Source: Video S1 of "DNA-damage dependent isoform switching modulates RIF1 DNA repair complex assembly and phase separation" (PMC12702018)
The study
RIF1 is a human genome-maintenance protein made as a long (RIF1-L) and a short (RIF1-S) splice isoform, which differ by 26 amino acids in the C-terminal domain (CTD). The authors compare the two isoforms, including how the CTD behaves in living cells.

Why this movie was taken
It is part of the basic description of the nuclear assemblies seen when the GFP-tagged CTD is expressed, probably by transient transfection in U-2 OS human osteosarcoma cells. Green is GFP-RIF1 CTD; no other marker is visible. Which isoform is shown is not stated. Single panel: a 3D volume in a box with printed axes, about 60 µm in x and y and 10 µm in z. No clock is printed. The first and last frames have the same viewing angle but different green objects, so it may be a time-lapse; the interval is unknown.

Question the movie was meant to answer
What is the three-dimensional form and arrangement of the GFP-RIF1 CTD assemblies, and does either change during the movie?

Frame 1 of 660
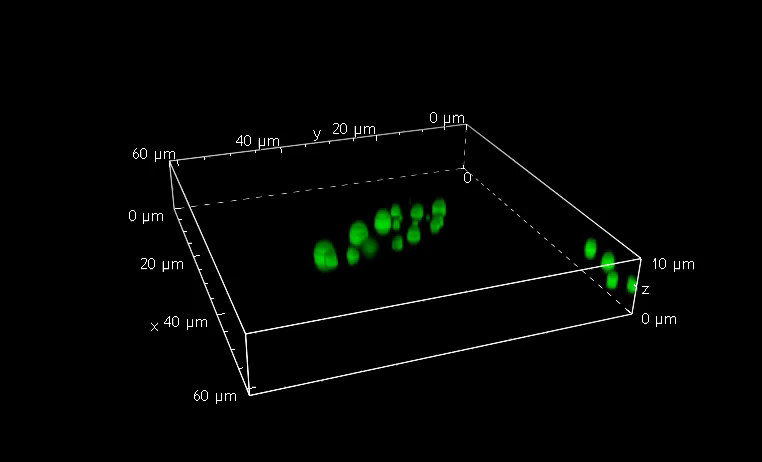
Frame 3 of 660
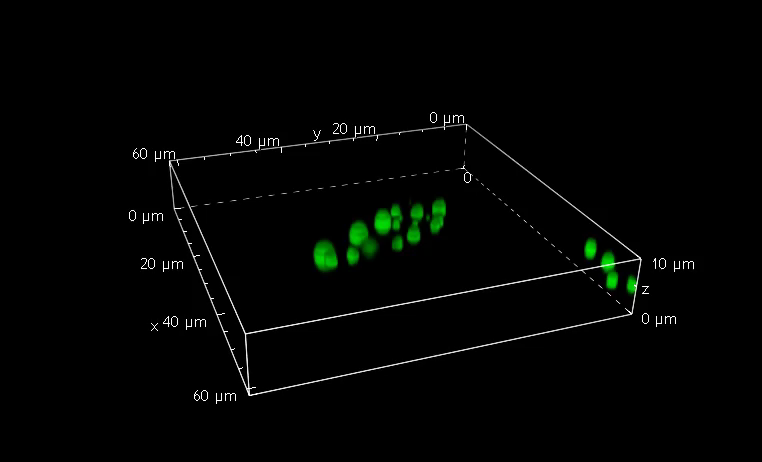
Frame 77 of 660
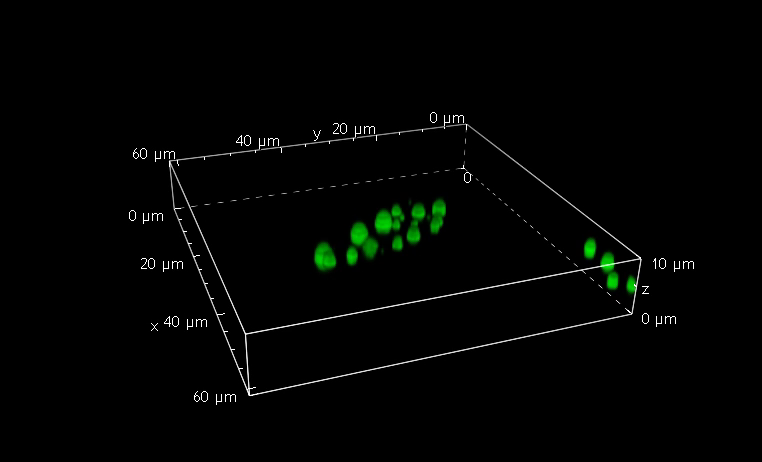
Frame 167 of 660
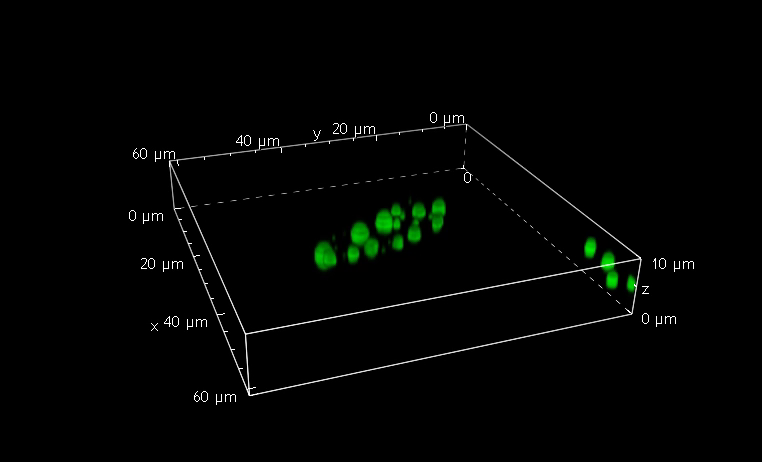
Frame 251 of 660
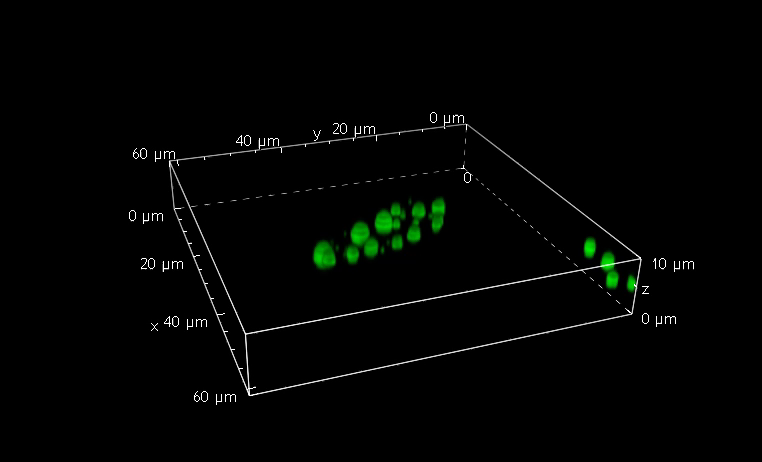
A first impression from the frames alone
Abrupt contraction with brightening, and slow widening with dimming, as an asymmetric cycle. Seen: the second-largest body loses about a sixth of its outline and brightens between two recorded volumes (near frame 17), slowly widens and dims by about frame 167, and contracts again near frame 347. The body nearest the largest pair dims and broadens before contracting in one step near frame 257. Known: single-plane movies from the same study show hollow shells losing their lumen and contracting, and vacuoles in DNA droplets can grow and burst repeatedly (PMC10275875). Inference: these bodies slowly build an internal dilute space and vent it quickly. This sawtooth is not what simple Ostwald ripening or a solid aggregate would give, and it would imply an energy source or a slow composition change that refills the lumen.

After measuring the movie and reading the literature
Hollow nuclear droplets burst shut, then refill slowly
Some hollow droplets made of a piece of the human protein RIF1 empty their centre within seconds and become smaller solid balls with little change in protein signal, then regrow small internal bubbles that merge over a minute or more into a new hollow; a few do this twice.

What cannot be tested comes first. None of the files contains an energy-depletion, low-light or lumen-label control, so the cause of refilling is open. All 15 unbleached closures in the two FRAP movies follow the bleach, although the pre-bleach period is too short to decide anything.

The named steps are present. The piece of RIF1 filmed here forms hollow bodies in the nucleus. In the 3D movie, three of 14 tracked bodies shrink by 8-12% and brighten by about 11-15% in one ~25 s interval while their summed signal changes by at most about 3%. Only the second-largest body steps twice, and its first step, at frame 17, loses 10% of its sum. At a looser 5% cut-off there are seven such steps and five opposite ones, so this movie alone does not show a general sawtooth. S2 gives two of each.

The planar movies show what the 3D view hides. In S4, 10 of 14 unbleached short-isoform bodies lose their dark core, 12 times in all; in S5, three of 22 long-isoform bodies do. In all 15 events the cubed outer radius falls, to 0.43-0.72 of its former value, while GFP in the plane stays at 0.97-1.10. Closing takes one or two 5 s intervals; in 12 events the core is halfway reopened after 30-80 s. In S3 one large shell is caught opening at one side, becoming a C and rounding up; two smaller ones close and then refill with merging holes, but beside a bleached body.

Venting followed by slow re-vacuolation is therefore well supported for these events. Applying it to the three main-movie bodies is inference. Local rupture was seen once. Repetition was seen in two of 36 unbleached bodies, so 'cycle' is thinly supported, and an energy source is not supported.

The source paper already states that these bodies undergo 'spontaneous cycles of closure and reopening'. It links loss of the donut form after bleaching to laser exposure; unbleached neighbours in its own movies do the same, which matters when reading solid-ball and donut recovery times. The shape sequence itself is known from fuelled synthetic droplets, whose vacuoles fuse, are expelled and collapse the shell repeatedly (PMC10582082). What remains new is the measurement in RIF1 bodies in living nuclei. The decisive experiment is closure rate against light dose and ATP depletion, in many cells of each isoform, since the present comparison rests on one cell each.

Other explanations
1. Imaging or bleach light as trigger (about 40%, compatible with venting as the shape change). For: the S4 target closed right after its bleach; two S3 closures lie beside the bleached body; no unbleached closure was recorded before a bleach. Against: S4 closures are spread over ~200 s and across the nucleus, and the main movie, whose legend mentions no bleach, has 3 clean steps. A local bleach pulse is therefore probably not required; general imaging light remains open.
2. Passive re-equilibration rather than an active cycle (about 45%; overlaps with 1). For: PMC10275875 states vacuoles typically form this way. Against, weakly: 2 of 14 S4 bodies closed twice, and neighbours are asynchronous.
3. Focus, depth or rendering steps in the main movie (about 15%). For: coarse sections, A loses 10% of its sum at frame 17, and steps of 5-8% occur in both directions. Against: the three clean steps keep their sum within 3% and differ in time, with B and n1 unchanged in mean.
4. Fusion. Against for A at 347, C and G, as sums rise by at most about 3%. It or another gain of material fits P, D and F.
5. Filling at constant outer size. Contradicted by the 28-57% fall of cubed outer radius in the 15 events.

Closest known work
PMC10582082 (opened in passages) is the nearest outside result: in chemically fuelled coacervates, multiple vacuoles form and fuse into one, the contents are expelled when the shell is too thin, the shell collapses to a droplet, repeatedly. Same sequence of shapes; differs in being synthetic and, in that passage, during dissolution.
PMC12702018 (source, opened): same bodies; cycles named in one sentence.
PMC10275875 (opened in passages): DNA droplets with an enzyme; repeated vacuole growth and popping with rapid deflation; known drive, tens of minutes.
PMC11465050 (opened in passages): hollow nuclear poly-PR condensates; no closure cycle in the passages read.
PMC10870063 and PMC8468574: not opened, search results only.
Left as new: only the measurements in RIF1 bodies in living nuclei (fast closing against slow reopening, outer-volume loss with little change in GFP, one imaged rupture, closures in unbleached neighbours).

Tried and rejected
Common illumination change: rejected. General sawtooth in the main movie: not supported at the 5% level, 7 steps against 5 mirror steps. S2 as a repeat: not found, 2 against 2; its projection hides lumens, so the method may be blind there. Area alone: too noisy (B at 347). Predicting shrinkage from the measured inner radius: failed; mostly 2-20% predicted against 28-57% observed, probably because blur makes the inner radius too small. S5 downward jumps: judged segmentation faults. Volumes 21-22 for n2 and n3: segmentation failed after I substituted the raw green channel at volume 21; unused. A radius script crashed; area traces replaced it. P, D and F: signal rises, so not the claimed event.

